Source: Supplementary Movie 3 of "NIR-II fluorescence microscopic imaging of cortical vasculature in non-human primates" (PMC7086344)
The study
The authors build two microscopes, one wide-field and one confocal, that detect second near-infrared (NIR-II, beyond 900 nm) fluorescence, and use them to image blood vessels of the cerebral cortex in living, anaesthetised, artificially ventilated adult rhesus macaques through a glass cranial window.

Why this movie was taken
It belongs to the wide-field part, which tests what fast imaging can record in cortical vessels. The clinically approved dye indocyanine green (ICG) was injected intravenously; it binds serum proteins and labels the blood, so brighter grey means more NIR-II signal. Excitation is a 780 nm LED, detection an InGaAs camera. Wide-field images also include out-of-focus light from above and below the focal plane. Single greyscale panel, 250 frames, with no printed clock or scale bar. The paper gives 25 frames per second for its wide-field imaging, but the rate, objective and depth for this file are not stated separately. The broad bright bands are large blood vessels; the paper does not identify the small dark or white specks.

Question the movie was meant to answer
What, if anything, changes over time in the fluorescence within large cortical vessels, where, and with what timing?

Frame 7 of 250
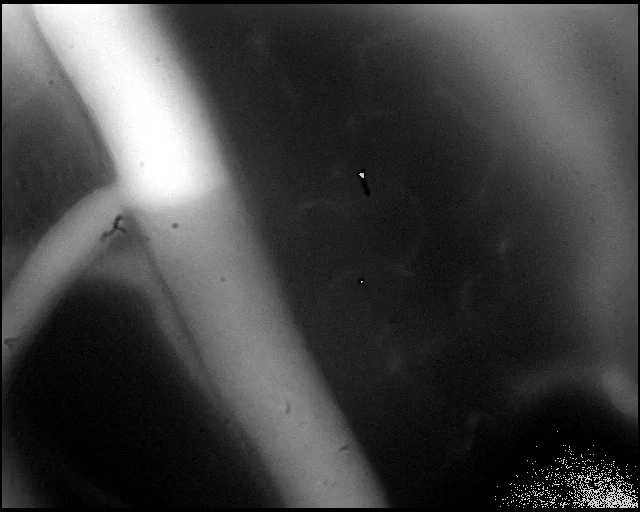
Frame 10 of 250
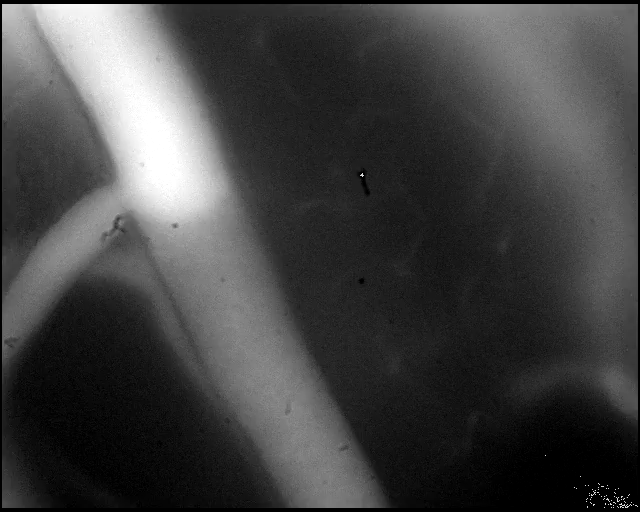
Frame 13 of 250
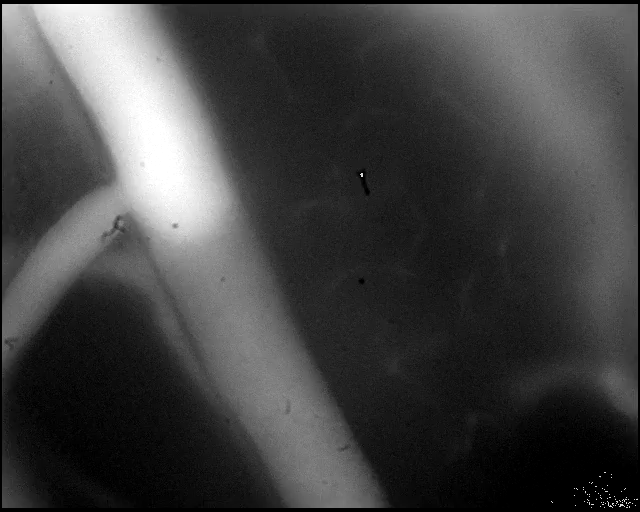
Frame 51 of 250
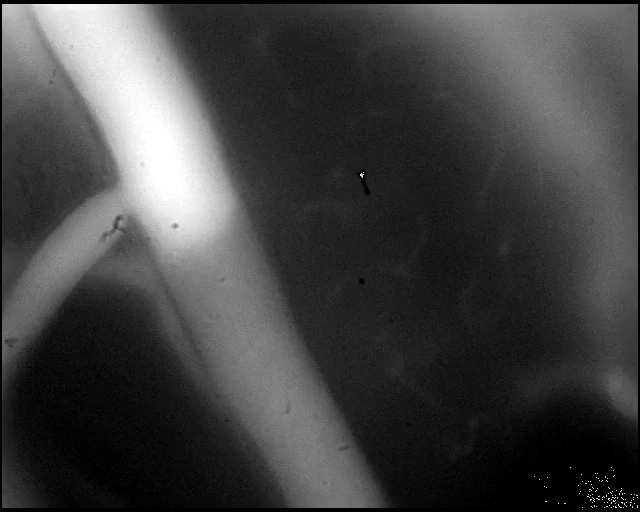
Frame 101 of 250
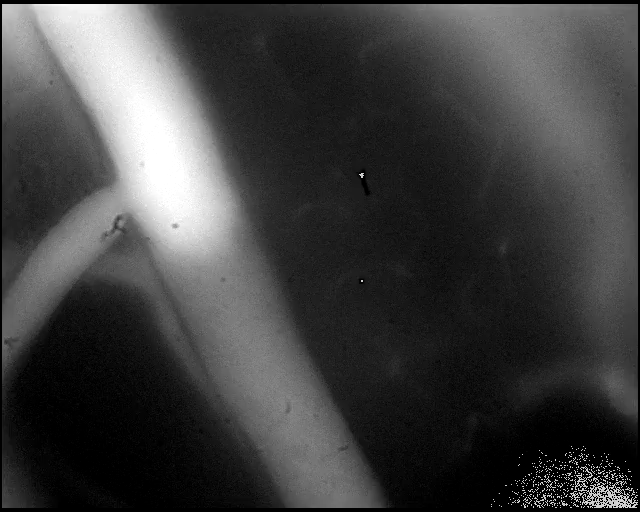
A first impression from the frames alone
Beat intervals may lengthen and shorten with the slow cycle, like respiratory sinus arrhythmia. The minima in the notes are not evenly spaced: 92 to 131 and 167 to 206 take about 39 frames for three beats, or 13 each, whereas 56 to 92 takes 36 for three and 131 to 155 to 167 runs at 12 per beat. A constant 12.5-frame beat sampled at whole frames should alternate 12 and 13 instead of grouping long intervals as retreats become shallower and short ones as they deepen. Ventilation is known to modulate heart interval and pulse arrival. The notes report a steady beat, so this is new, but each minimum is uncertain by about one frame.

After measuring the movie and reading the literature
Pulse timing in a brain vessel follows slow cycle
In one vessel of one anaesthetised, ventilated macaque, the heartbeat-driven jumps of a bright/dark blood border come at intervals that lengthen and shorten by a few percent in step with a three-second cycle of tissue movement that is probably the ventilator.

What could not be tested comes first: the files hold no ECG or airway trace, and the substitute, a pulse signal away from the border, did not give a secure answer.

A large cortical vessel here carries a bright/dark border that snaps back upstream at each heartbeat and then creeps forward. The first reader suspected uneven spacing. In this one vessel, that is right. Twenty retreats average 12.51 frames, matching the paper's 502.9 ms. Their 19 intervals run from 11.5 to 13.1 frames in three similar groups, several near 12.8 and then one or two near 11.6. A 76-frame sinusoid explains over 70% of the variance, and neighbouring intervals correlate positively where rounding or jitter would make them negative. Fitted to two cycles, the sinusoid predicts the third, with held-out correlation 0.83-0.86. A simulated constant beat riding on the observed slow swing gives about a tenth of the slow modulation. No frames repeat.

The tissue moves with the same slow period, and the shortest interval coincides with its fast phase in three of three cycles. About 20 cycles per minute suggests the ventilator; that is inference.

Does the heart itself change interval? Upstream wall motion shows a modulation of matching phase, 0.27 frame against 0.53 at the border. But the wall far from the border shows none beyond its null in four of four fits. Near the border it is positive in four of four, where scattered border light could contribute. Removing brightness ramps drops the full-wall value to 0.15, within its null, in one model, and leaves 0.44 in another. Movie 1, with no border, gives a weak modulation that one model removes; Movie 2 has no power. Because the heart runs at nearly six beats per slow cycle, slow harmonics overlap the very sidebands these tests need.

So the timing is seen and its cause is untested. Ordinary respiratory sinus arrhythmia remains the simplest account, at about 60%. Pigs ventilated at 20 breaths per minute averaged 18.6 ms; the border's swing is about 43 ms, larger but of the same order. Atropine at induction argues for a weak vagal part. A local shift in when the junction gives way is the main rival.

Supplementary Figure 5 plots seven of these peaks and fits a straight line. Read by eye, they lie 480, 520, 520, 520, 480 and 480 ms apart: the pattern is there, unremarked. What is new is only the readout, a fluorescence border in one macaque vessel. The session's ECG and airway records would decide the cause.

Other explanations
1. Local delay: heart steadier, and ventilation changes venous or intracranial pressure, pulse arrival or flow balance at the junction, so the border gives way earlier or later in each beat. About 30% as main cause. FOR: far-wall and most Movie 1 signals show no secure modulation; retinal vein collapse comes 60-220 ms after the R wave and is unstable in some people. AGAINST: the near wall shares the phase, lower-lumen intensity fits either value (0.38).
2. Fiducial shift from slow baseline and amplitude change: about 4%; simulated maximum 0.14 frame.
3. Rounding or measurement noise: under 2%; wrong lag correlation, held-out r 0.83-0.86.
4. Dropped or uneven frames: about 4%. No duplicates or obvious double steps; would have to recur in the same part of the tissue cycle 3 times. Timestamps not available to me.
Limit on all off-border tests: the heart runs at about 6 beats per slow cycle, so slow-cycle harmonics overlap the pulse sidebands; wall estimates range 0.15-0.44 by model. The border estimate is stable, 0.53-0.59.

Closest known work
Nearest, PMC1142342 (opened): ventilated anaesthetised pigs, 20 breaths/min, ECG; mean RSA 18.6 ms, heart-rate CV 2.2%. Same: slow rate, kind, order of size. Differs: species; ECG and airway flow measured there, neither here. Left as new: only the readout, a fluorescence border in one macaque cortical vessel.
PMC10278619 (opened): retinal vein pulsation video with ECG; heart-rate variability visible beat to beat. Differs: retina; ECG present; respiratory band recorded but not used.
PMC9301041 (passages opened): RSA under ventilatory support in humans.
PMC6058306 (abstract opening only): respiratory-induced frequency variation from pulse oximetry; same kind of signal.
PMC6018479 (abstract opening only): heart-rate periodicity in ventilated rats.
PMC7086344 (source): same data, constant period assumed.

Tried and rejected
My first claim that the wall independently confirms a shared pulse modulation, and that the border doubles it, is withdrawn: wall amplitude is 0.15-0.44 by model and the far wall is null. Beat-by-beat wall onsets: too noisy, interval correlation with the border 0.1-0.56. Border columns 210-222: poor contrast. Right wall, upper-left wall: F about 1-4, not secure; upper-left tissue intensity F 5.4, not tested further; lower-lumen F 1.8. Retreat minima: noisy in border position, SD up to 0.94. Movie 2: no power. Seven searches gave no macaque ECG reference under these conditions.

